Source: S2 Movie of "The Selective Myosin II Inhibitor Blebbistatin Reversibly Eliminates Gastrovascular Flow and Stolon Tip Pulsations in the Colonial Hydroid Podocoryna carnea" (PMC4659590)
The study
The authors film living stolons, the tubes by which a colony spreads over a surface, and test how drugs acting on myosin II (blebbistatin) or actin (latrunculin B) affect movements of the stolon tip and of the fluid-filled gastrovascular lumen inside the stolon.

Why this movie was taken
It shows one tip of a stolon still attached to its colony (strain P3, fed a day earlier), growing on a cover slip in a flow-through seawater chamber. Single panel, differential interference contrast at 400X, no fluorescent marker; a red filter (>580 nm) prevents inactivation of the drug. The protocol is DMSO control seawater for 60–90 min, 0.255 mM blebbistatin for 90 min, then control seawater again. The movie joins three separate time intervals, so the clock jumps; yellow labels name the interval (the first reads "Prior to Blebbistatin", the last "Post Blebbistatin"). One frame every 4 s within intervals; clock in hours:minutes, 00:33 to 04:00. Scale bar 20 µm.

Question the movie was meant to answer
How do the position of the stolon tip and the width of the lumen behave over time in each of the three intervals, and do they differ between intervals?

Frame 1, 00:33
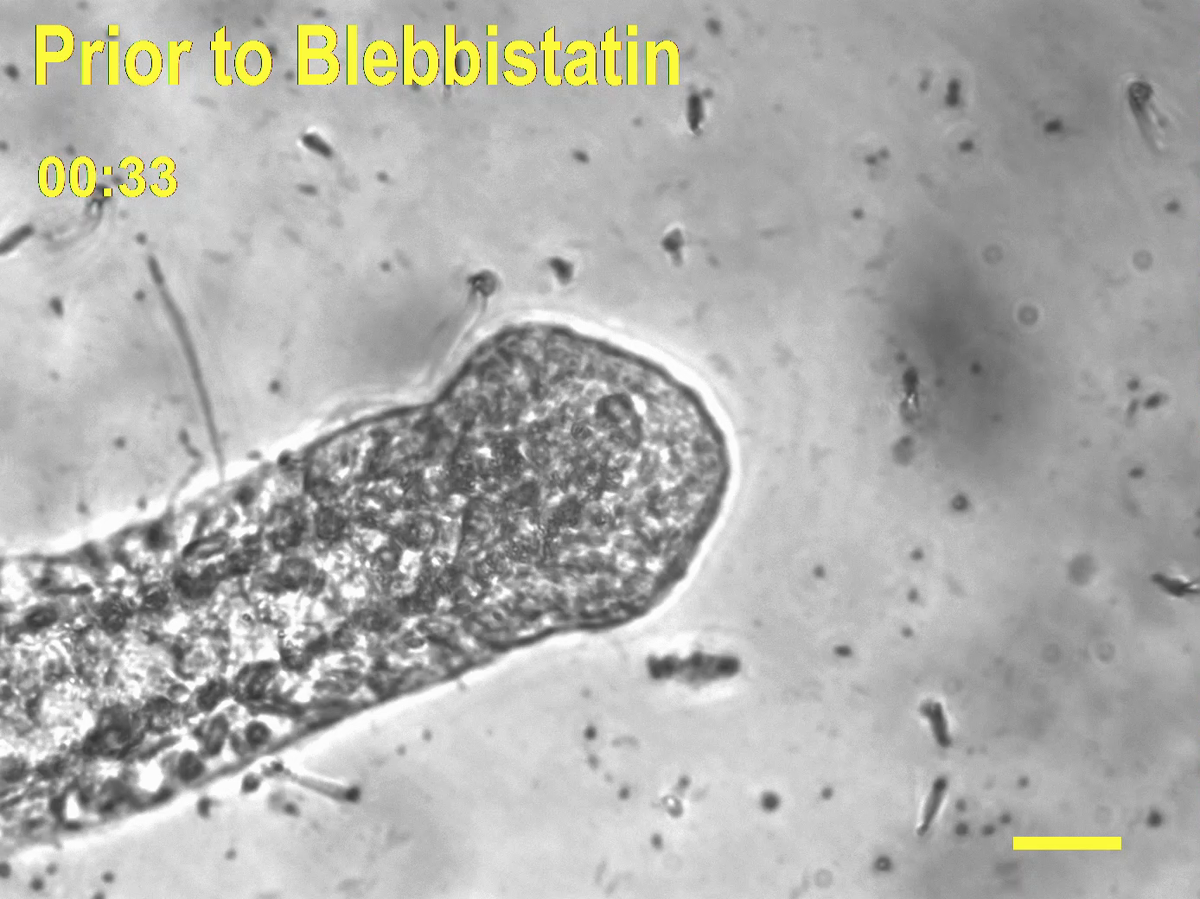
The stolon is a living tube made of two epithelia, an outer ectoderm and an inner endoderm, separated by thin mesoglea and cased in a chitinous perisarc. The endoderm encloses the gastrovascular lumen, which carries food-laden fluid from the polyps. In other hydroids, stolon tips advance by rhythmic pulsation, with forward extension and partial retraction over minutes, while the lumen behind widens and narrows. Forces could come from contraction of the epithelial cells themselves, from fluid pressure driven by the colony, or from both. Blebbistatin blocks the myosin II ATPase, so it tests whether actomyosin contraction is needed for tip movement, lumen cycling or both; the final drug-free interval asks whether any effect reverses.

Here, in control seawater, the tip is intact: densely packed, finely granular tissue fills a rounded cap slightly broader than the neck behind it. Thin films along the neck are probably perisarc. Farther back, the lumen appears as a paler central band with granular contents, flanked by coarse, vacuolated cells that are probably mostly endoderm. The band fades before the cap, so the lumen is at least partly open but seems not to reach the apex. A single frame cannot give the phase of any cycle.

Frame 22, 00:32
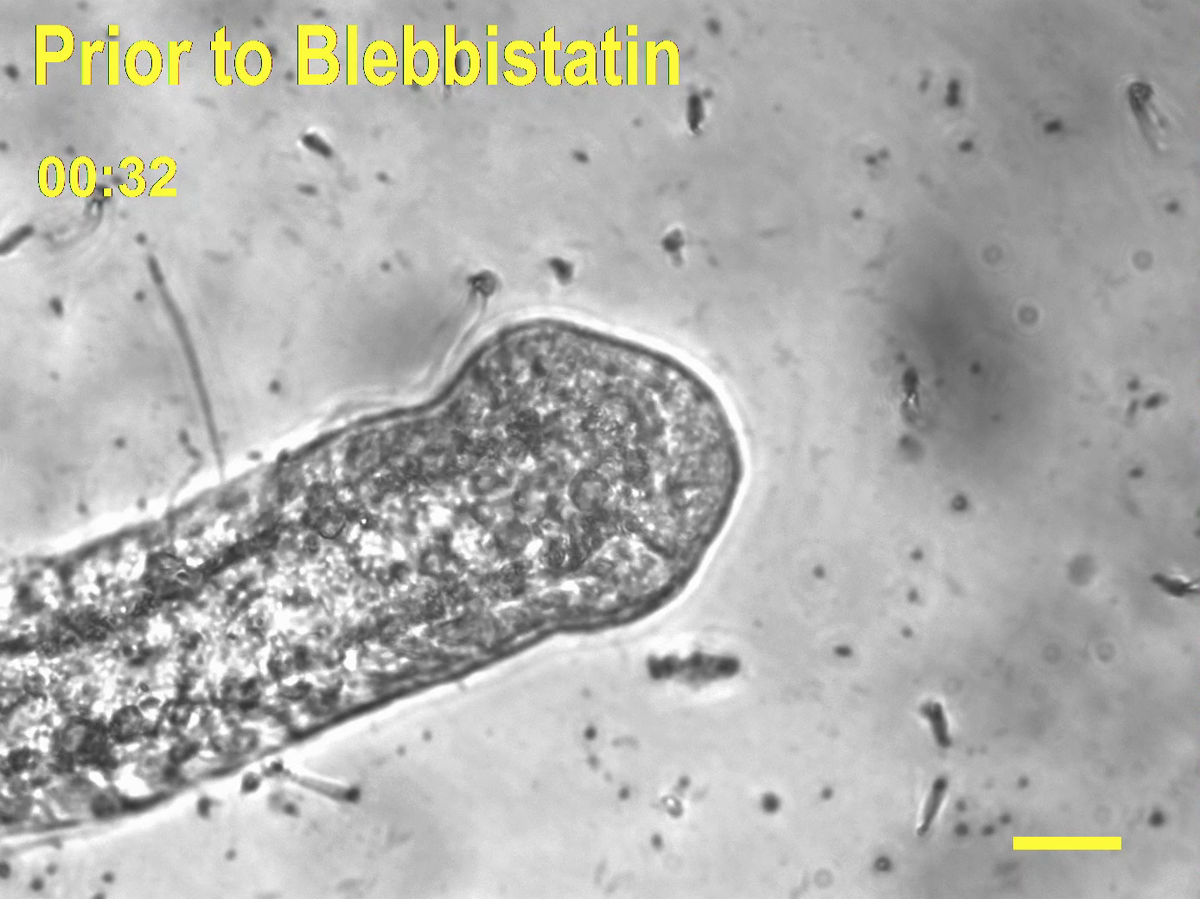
The stolon has passed through part of a pulsation cycle: the tip drew back about 4 µm in the first 16 s, then advanced about 6 µm over the next half minute, for a net gain of roughly 2 µm. The advance has now levelled off, and the lumen is wide. The clock steps backward by a minute, so I follow frame order at 4 s per frame, giving roughly a minute and a half.

The lumen was only partly narrowed during the withdrawal: the dark cell rows bordering it came together from about 21 to 18 µm apart, then separated to about 23 µm. The tip had already turned forward some 10 s before these rows parted. The stolon's outer width changes by only about 2 of 46 µm, so the lumen widens mainly at the expense of its wall: the coarse lining cells thin and move apart, while the granular contents spread toward the base of the cap. Pressure probably spreads the endoderm and helps push the tip forward, but endodermal cells actively changing shape and drawing fluid in would look similar. The close timing shows that the two movements are coupled, not which drives the other.

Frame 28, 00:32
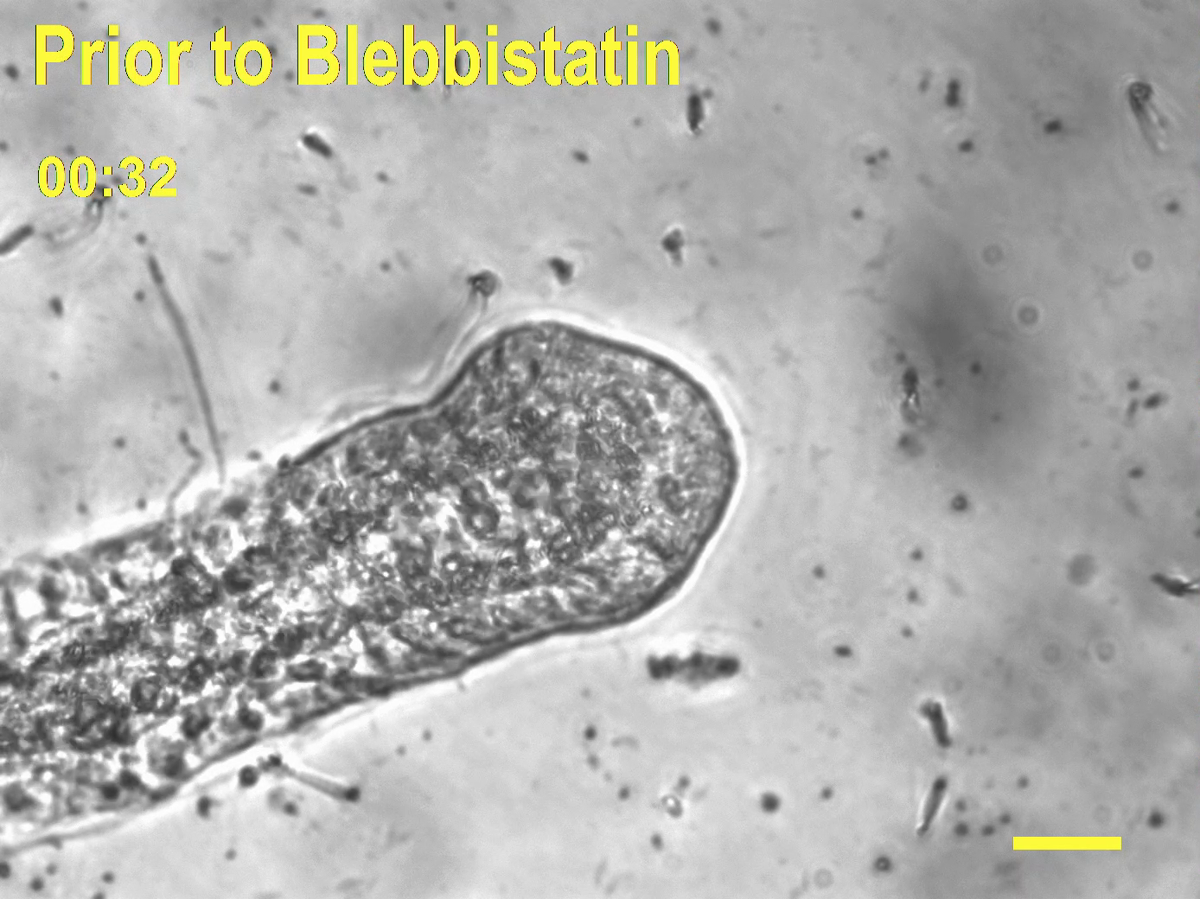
The stolon has entered the emptying half of its cycle: over about 24 s the lumen narrows progressively while the tip stops advancing and slips back less than 1 µm. On the colony side the dark cell rows bordering the lumen move toward the midline, closing by 5–7 µm, while the coarse, vacuolated cells outside them bulge inward. The whole tube also narrows there by about 3–4 µm, so the loss of volume is shared between a thicker wall and a thinner stolon. The pale space at the base of the cap has only begun to fill in.

Lumen closure is well under way while the tip is still nearly stationary, so retraction probably lags luminal narrowing. Closure also runs from the colony toward the tip, which fits fluid being pushed or drained back toward the colony, although no particle can be followed clearly enough to show backflow. In this species, muscle fibres in the endoderm run along the stolon to its tip, and their contraction has been proposed to make these cells columnar and close the lumen [PMC3743812]; recoil as pressure from the colony falls would look similar. With no drug present, this is the baseline cycle against which blebbistatin will be judged.

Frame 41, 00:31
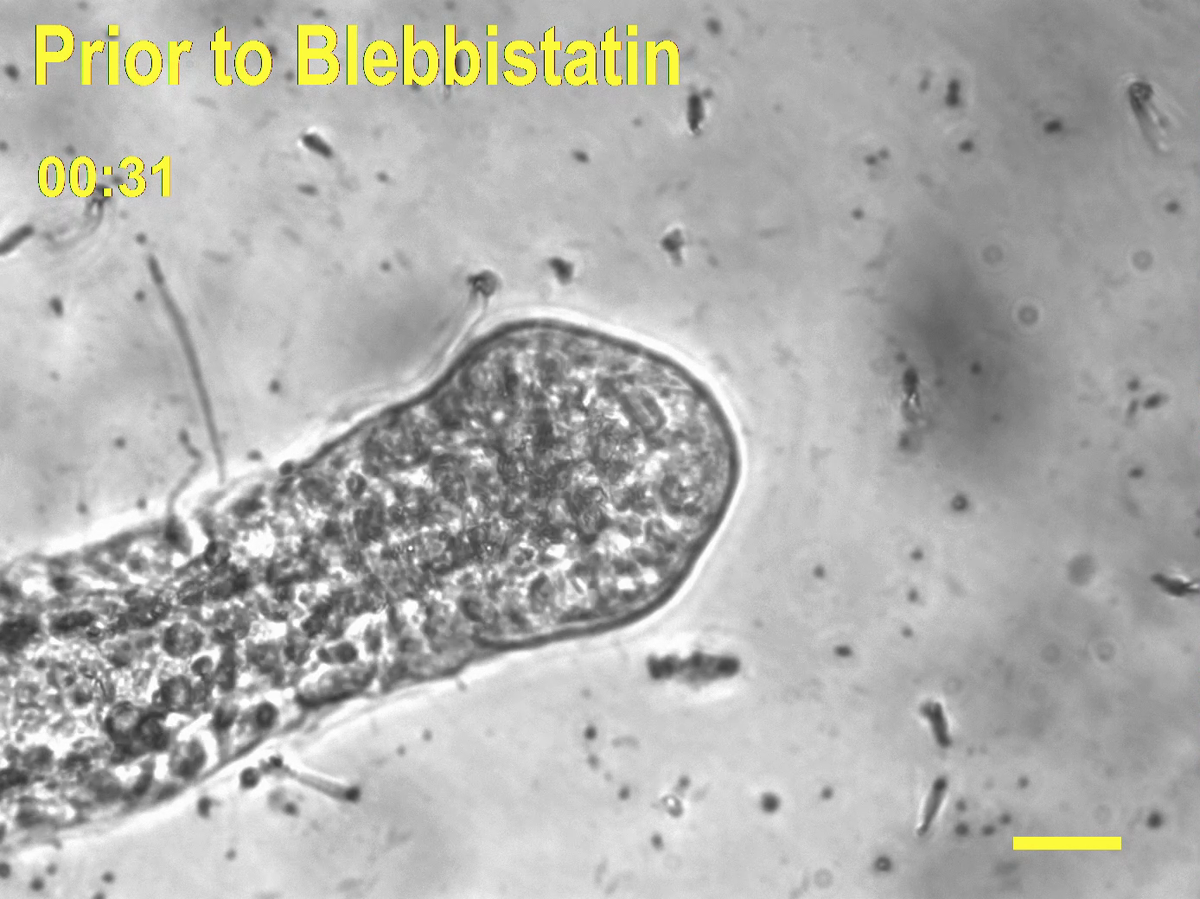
The stolon goes on emptying toward its tip over roughly a minute, while a brief partial refill appears on the colony side. Near the base of the cap the dark rows bordering the lumen close from about 20 to 12 µm apart, and rounded endodermal cells crowd the pale space. Farther toward the colony the same rows come together first, then move apart again from about 13 to 17 µm, and fine granular contents fill the gap. This opening does not travel to the cap.

Opening on the colony side while the cap's base closes suggests that fluid is arriving from the colony and pressing the endoderm outward locally. Relaxation or shrinkage of those cells could do the same, and no particle clearly shows inflow. Wall tissue along the neck slides several micrometres tipward meanwhile, so closure may also squeeze material toward the cap.

The apex slips back by less than 1 µm and then regains about 1 µm, so the retraction I expected to follow lumen closure did not appear. Tip and lumen movements are therefore less tightly matched than I suggested; perhaps the tip responds only when the lumen near its base changes.

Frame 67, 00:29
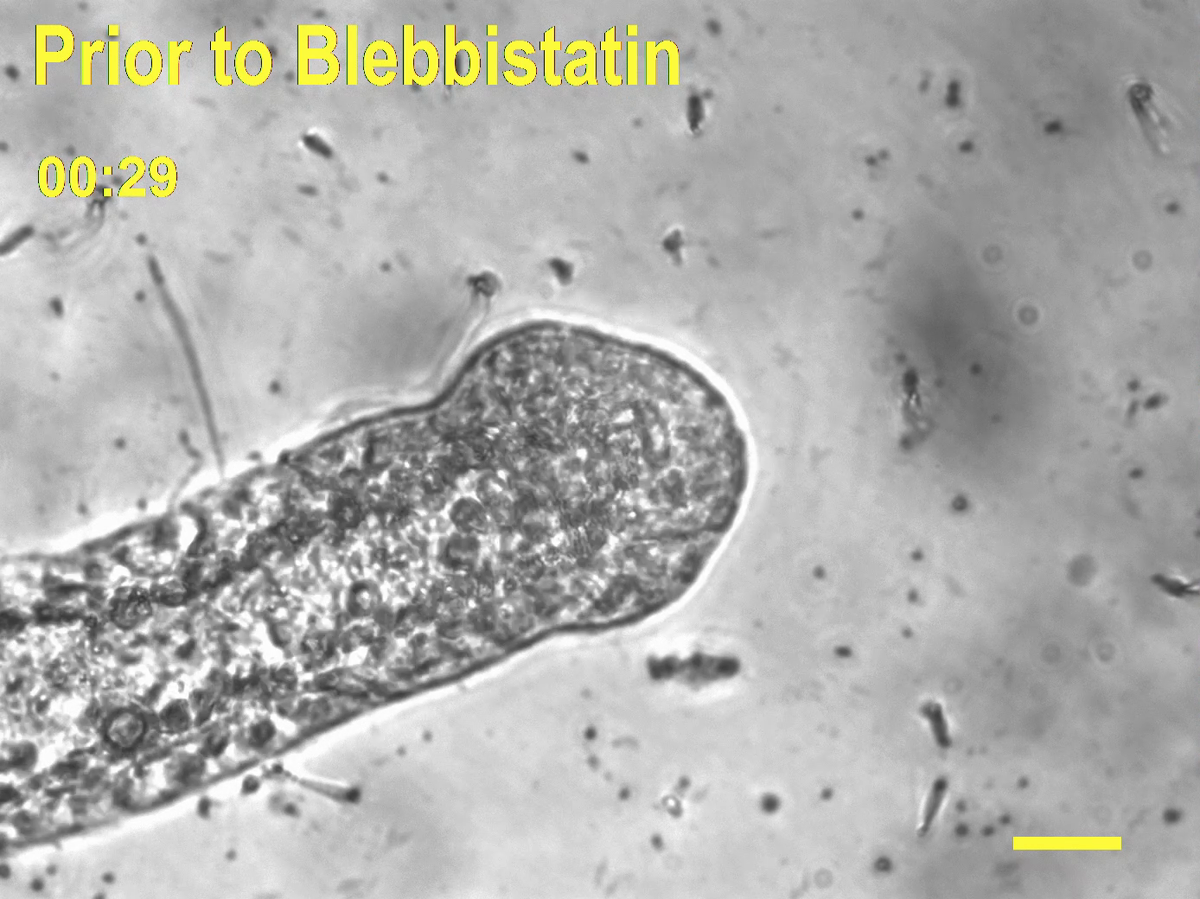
The stolon runs through a full pulse in just under two minutes: its lumen closes, the tip retracts, then both expand. The colony-side lumen collapses first, as coarse endodermal cells thicken on both flanks and press the dark bordering cells together, and the tube there loses about 4 µm of its outer width, while the tip creeps forward about 1 µm. Only later does the tip withdraw, by nearly 6 µm in about half a minute, as the lumen slowly begins to reopen. In the last 15–20 s the endoderm thins sharply, granular contents fill a broad channel to the base of the cap, and the tip advances about 6 µm, a net gain near 1 µm.

Retraction therefore does follow closure, with a delay; my previous note judged its absence too early. The fast final phase fits fluid arriving under pressure, though active endodermal relaxation or shrinkage is not excluded. The slower withdrawal could be contraction of the axial endodermal muscle fibres known to reach the stolon tip in this species [PMC3743812], or elastic recoil.

The clock appears to count down toward drug addition, rather than running erratically.

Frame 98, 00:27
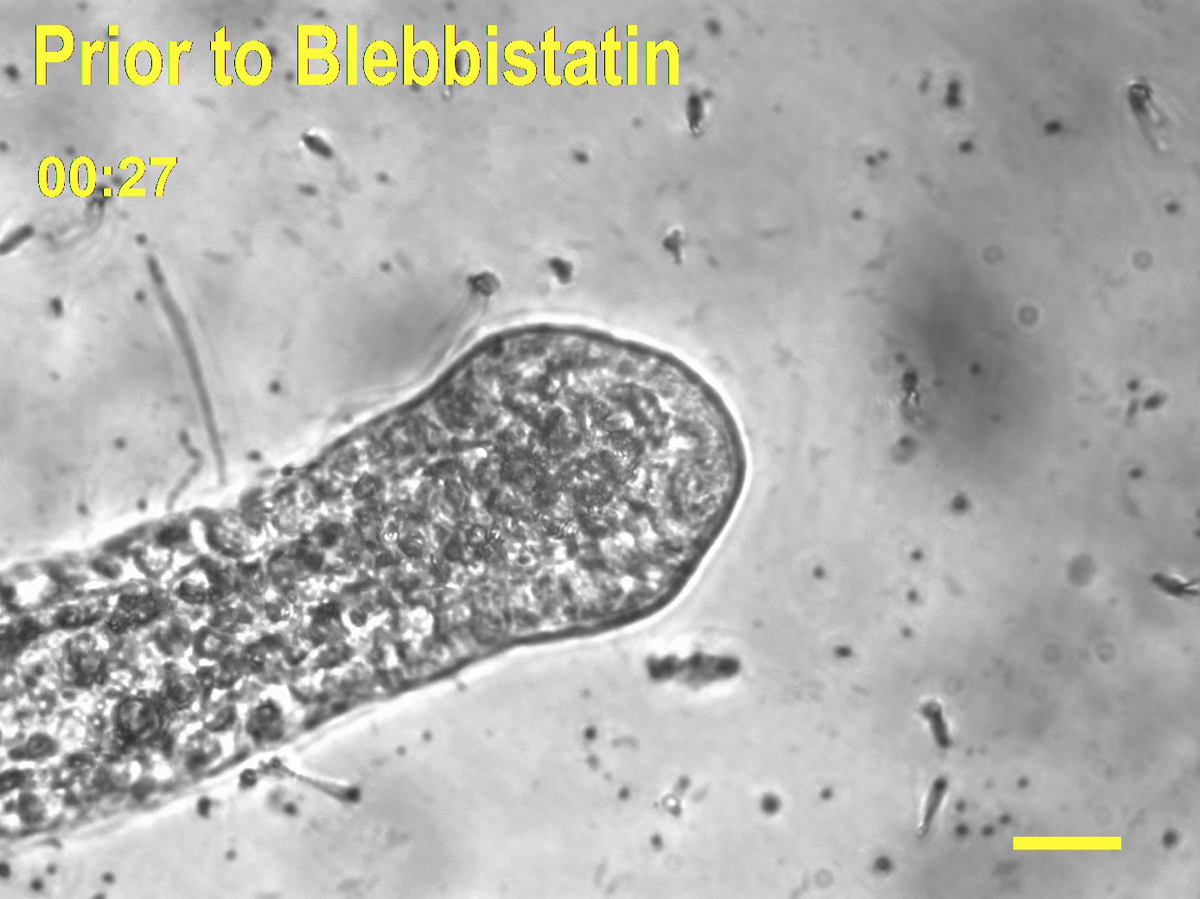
The stolon empties its lumen again over about two minutes. The lumen stays wide, with a pale channel reaching the cap's base, for about 40 s. The coarse endoderm then thickens inward, and rounded cells crowd the distal channel until its dark borders are hard to follow. The colony side brightens briefly late on, probably a weak refilling that did not reach the cap.

The inner tissue also slides lengthwise. A large round body beside the lumen and vacuolated cells across from it shift about 6 µm toward the colony while the lumen is still open, then return slightly farther tipward as it narrows. The outermost wall moves much less, so the layers probably shear. Only after the colonyward slide does the apex withdraw, by 1–2 µm, recovering most of that by the end. This suggests tissue tension as well as fluid pressure acts on the tip, though not what generates it.

Retraction here accompanies narrowing rather than reopening, so the delay I described is not fixed.

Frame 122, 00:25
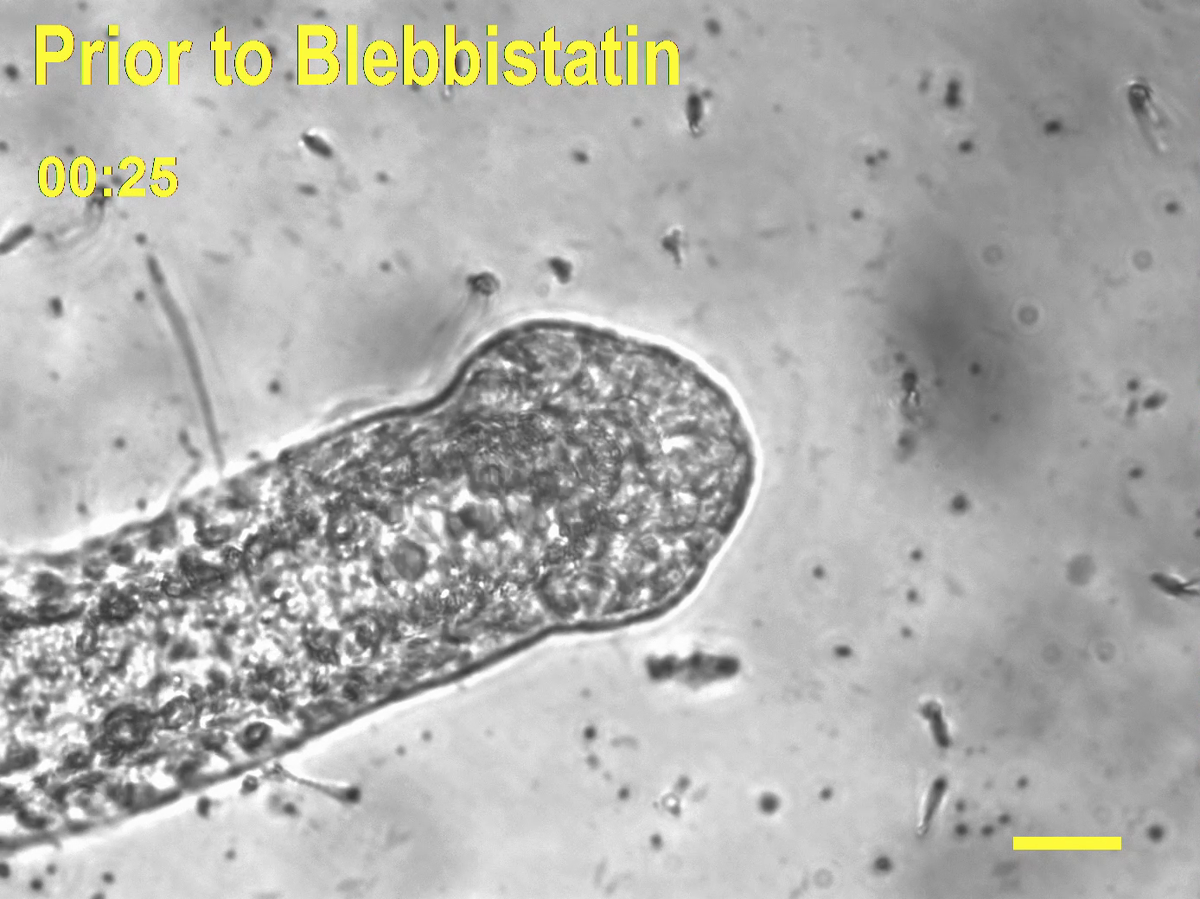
The stolon finishes emptying and then refills in about a minute and a half, repeating the sequence seen in the pulse before last. The lumen first narrows to a crowded core, with coarse endodermal cells thick on both flanks, while the apex still creeps forward about 2 µm; some advance therefore needs no open lumen nearby. The apex then withdraws about 6 µm within some 30 s, and most of this is over before the lumen visibly opens toward the cap. Finally the dark bordering rows part, pale granular contents spread toward the cap, and the tip advances about 5 µm in some 20 s, for a net gain of 1–2 µm.

As the tip withdraws, the cap forms a sharper shoulder over the neck, which persists during refilling. Tissue through the whole cap moves colonyward by 9–12 µm, farther than the apex itself, so the cap is drawn back as a unit and its cells probably shorten or tilt. Actomyosin contraction could do this; fluid pressure or endodermal relaxation could power the re-extension. Deep withdrawals now recur roughly every 3.5–4 minutes, the rhythm blebbistatin must be judged against.

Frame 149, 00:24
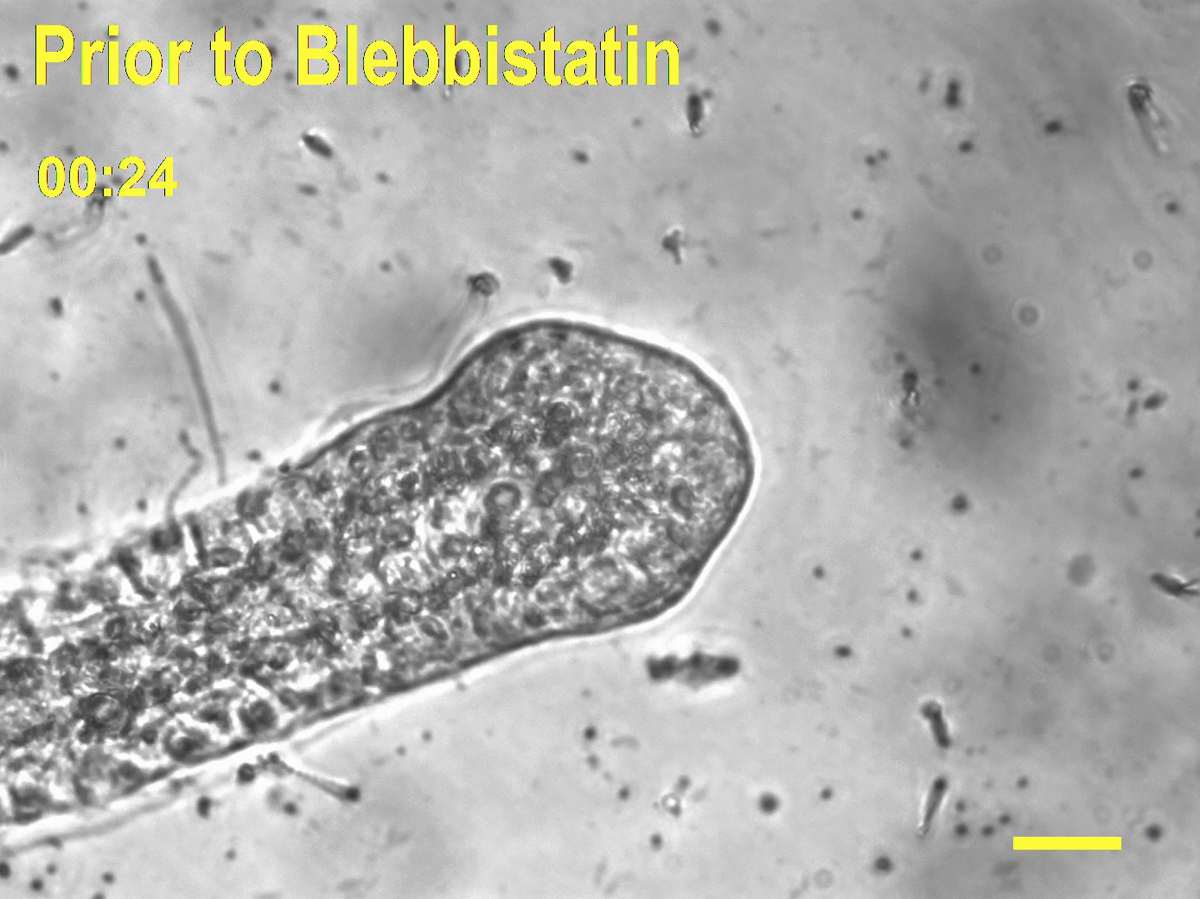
The stolon keeps its lumen open for most of this interval, makes one small pulse, then begins to close. For the first half minute or so the channel stays wide, its dark bordering rows separating to about 24 µm. A rounded body in the lumen moves about 8 µm colonyward at this stage, while the neck wall slides only about 3 µm the same way. This favours some backflow on top of the tissue sliding seen earlier, although the body could be loosely attached.

The colony-side lumen then narrows briefly, with coarse cells crowding in, and the tip withdraws about 2 µm before recovering it within half a minute as the channel brightens again toward the cap. Small pulses thus fall between the large ones, and here too a partial narrowing comes with retraction and reopening with advance. In the last 20 s the bordering rows converge rapidly and rounded cells crowd the channel, while the tip holds its place with no net gain.

On the colony side, the tissue also draws inward from a thin outer film, probably perisarc, so the whole tube narrows as it empties: lower luminal pressure or contraction of the epithelia could do this.

